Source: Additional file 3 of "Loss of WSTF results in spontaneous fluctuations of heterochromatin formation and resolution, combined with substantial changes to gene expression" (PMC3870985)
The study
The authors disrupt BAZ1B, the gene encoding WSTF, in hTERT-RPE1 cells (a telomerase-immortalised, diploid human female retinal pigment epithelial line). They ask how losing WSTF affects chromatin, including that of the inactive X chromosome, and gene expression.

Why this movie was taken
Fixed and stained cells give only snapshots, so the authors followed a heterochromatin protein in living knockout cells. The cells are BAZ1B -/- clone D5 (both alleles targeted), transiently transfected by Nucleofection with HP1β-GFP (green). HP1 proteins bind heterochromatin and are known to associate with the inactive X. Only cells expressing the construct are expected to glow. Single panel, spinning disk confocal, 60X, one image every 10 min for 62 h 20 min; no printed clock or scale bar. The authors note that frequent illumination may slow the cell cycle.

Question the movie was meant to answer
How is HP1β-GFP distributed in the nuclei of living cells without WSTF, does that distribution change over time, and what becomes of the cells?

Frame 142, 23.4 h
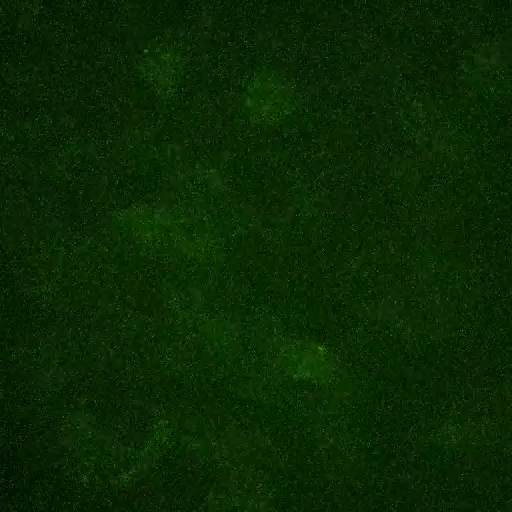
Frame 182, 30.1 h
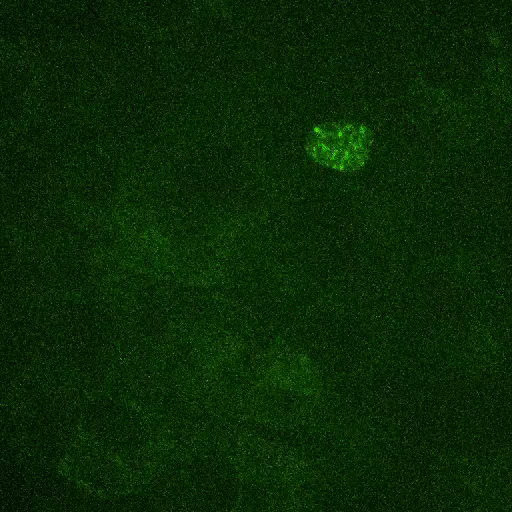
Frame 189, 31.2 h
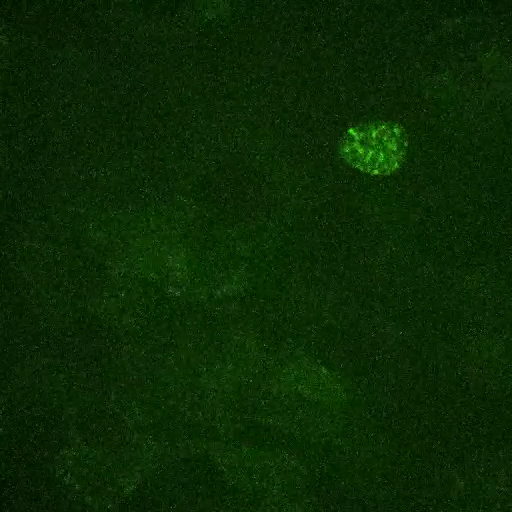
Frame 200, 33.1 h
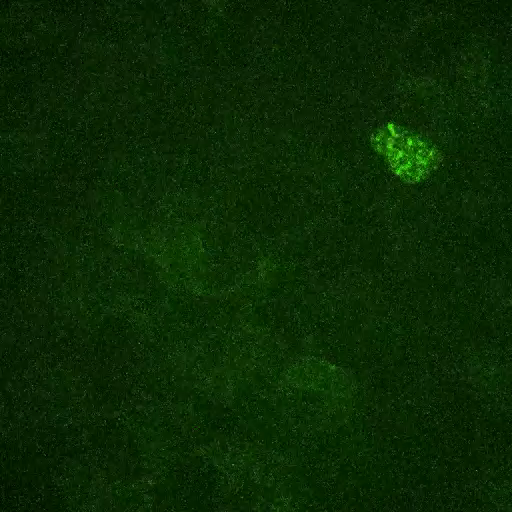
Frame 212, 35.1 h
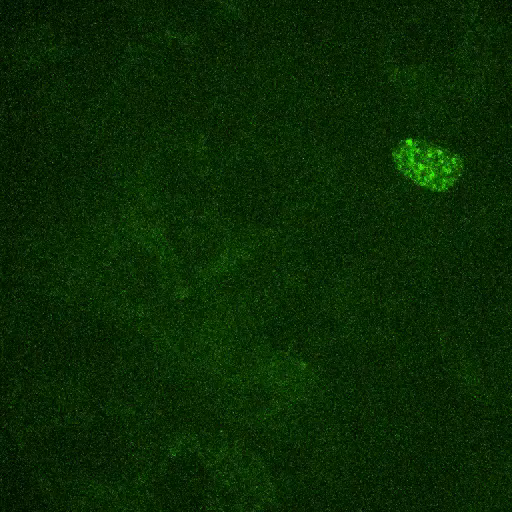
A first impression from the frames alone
HP1β clustering does not reverse when the reporter level falls. Seen (earlier measurements): total nuclear HP1β-GFP rises about sixfold from 23.4 to 35 h while relative cluster contrast rises about 1.5-fold. Total signal then falls by more than half to 62.3 h, yet contrast dips only modestly at about 46-53 h and recovers. The sheets agree: dim, weakly granular at 23-25 h, bright and clustered at 30-45 h, dimmer but still clustered at 58-62 h. Established: HP1β reads H3K9 methylation and exchanges within seconds. Inference: if clusters depended on HP1β concentration, as in a simple condensate, they should dissolve on the way down. The hysteresis suggests a scaffold built over the first ~10 h after mitosis that later outlasts reporter loss. Caveats: unlabelled endogenous HP1β is unknown, and bleaching could lower GFP signal without lowering protein.

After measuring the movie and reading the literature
Heterochromatin clusters do fade as the label falls
In the one nucleus this claim rests on, fluorescent heterochromatin clusters weaken again as the label declines, and two nuclei in another movie lose most of their clustering with almost no change in label, so the proposed one-way lock-in of clusters is not there.

First, what could not be tested: there are no z-stacks, no measure of unlabelled HP1β, no marker of the inactive X and no wild-type movie. The claim rests on one nucleus.

The first reader proposed that HP1β clusters, once built in this daughter nucleus, outlast the fall of the reporter. I followed it from 20 to 62 h and measured signal and granularity, using only pattern that repeats between successive frames so that camera noise does not count. Total signal climbs sixfold by 35 h and then halves. Granularity rises about 1.4-fold, then dips. Artificially dimming the bright nucleus barely alters the measure.

Persistence is not there. A lasting scaffold predicts more clustering on the way down than on the way up at equal signal. At levels 42-60 there is 20-23% less; at 34-42 the two agree, with only four rising frames. The late recovery is mainly one focus. Without it, granularity ends at 0.167, near 0.158 at 22-25 h and far below the 0.242 plateau. Averaged images, however, keep slightly more texture than at 24 h, and weak spots scarcely decline, so the reversal is large but incomplete. Nor did signal return to its early low, so survival of clusters there was never tested.

Focus was the main worry. Blur strong enough to imitate the loss would widen the nuclear edge; the real edge narrows. Granularity does fall as the nucleus spreads, and a small shift of plane remains possible.

Additional file 2 gives a cleaner case. Two of three neighbouring nuclei lose about 40% of their granularity in about three hours with no change in mean label, while the third is unchanged; their edges stay about as sharp. The one that divides had lost its clusters at least 11 h before mitosis. In Additional file 4 a nucleus gains clustering as its label drops. Thus in four of five usable nuclei clustering changes without matching change in label. This fits endogenous HP1 marking the blocks in fixed cells and mouse chromocentres whose size does not depend on HP1 level. Cause and mechanism are untested.

The authors already wrote of this movie that blocks appear to resolve toward the end, leaving the Xi-associated focus. The measurements support them, though I cannot confirm that the focus is the inactive X.

Verdict: the signal curve is right, the non-reversal is not, and the paper describes the true course. What remains new is modest: the numbers, and cluster loss at constant label in two nuclei.

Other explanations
1. Lasting scaffold with hysteresis (first reader): about 5%. For: some granularity remains (weak spots 4-7, texture 0.150-0.162 v 0.133 at 24 h). Against: matched levels give equality or the opposite sign; 2 of 3 nuclei in file 2 lose clusters outright. The test was also impossible here: final level (about 36) never reaches the early dim level (13-20).
2. Clusters follow reporter concentration: about 12%. For: contrast correlates with level on the fall (r=0.69) and both phases meet at level 34-42. Against: 20-23% lower on the fall at levels 42-60; loss at constant level in 2 nuclei of file 2; file 4 left nucleus doubles its contrast (0.19 to 0.38) as mean falls 82 to 44; the mother nucleus here is granular at level 15-28 (0.16-0.26).
3. Shape, rotation or a small shift of the imaged plane: about 13%. For: contrast falls as area grows (r=-0.61) and the nucleus turns. Against: edges narrow rather than widen; level-and-area match still differs (one bin); file 4 area also grows while contrast rises. Not excluded without z-stacks.
4. Bleaching alone: can lower signal but should not change relative contrast. Background median rises 37 to 45, so no lamp loss; GFP bleaching and turnover cannot be separated.

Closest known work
PMC3870985 (passages opened): nearest. Same movies; blocks reported by eye to appear and resolve, including in this movie. Left as new: numbers, the matched-level comparison, and cluster loss at constant label in 2 of 3 nuclei of Additional file 2; the passages read mention that movie only for division of a block-containing cell.
PMC7163299, Erdel 2020 (passages opened): mouse chromocentre size and compaction independent of HP1; overexpressed HP1α raises HP1 inside and outside at constant focus area. Differs: species, isoform, static populations, no WSTF loss.
PMC3068931 (passages opened): HP1β recovers more slowly in foci than when dispersed; no level series.
PMC7932698 (abstract only): stable HP1 domains despite rapid exchange. Not opened beyond the search result.

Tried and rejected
Uncorrected contrast: inflated by noise in dim frames. Per-frame edge sharpness: NaN in a check, noisy; replaced by averaged edge width with a blur control. Frames before 122: mitosis and mask spread. First Additional file 2 tracks: gaps and identity swaps; replaced by watershed tracks checked by eye. Additional file 4 right nucleus: mask takes in neighbouring glow after about frame 165, not counted. Mother and lower cell of this movie: too dim and no rise and fall, not counted. Frames clipped by the right edge: without them, same result. Lag-3 covariance: same course as lag 1. Saturation: at most 5 pixels in sampled frames of file 4.

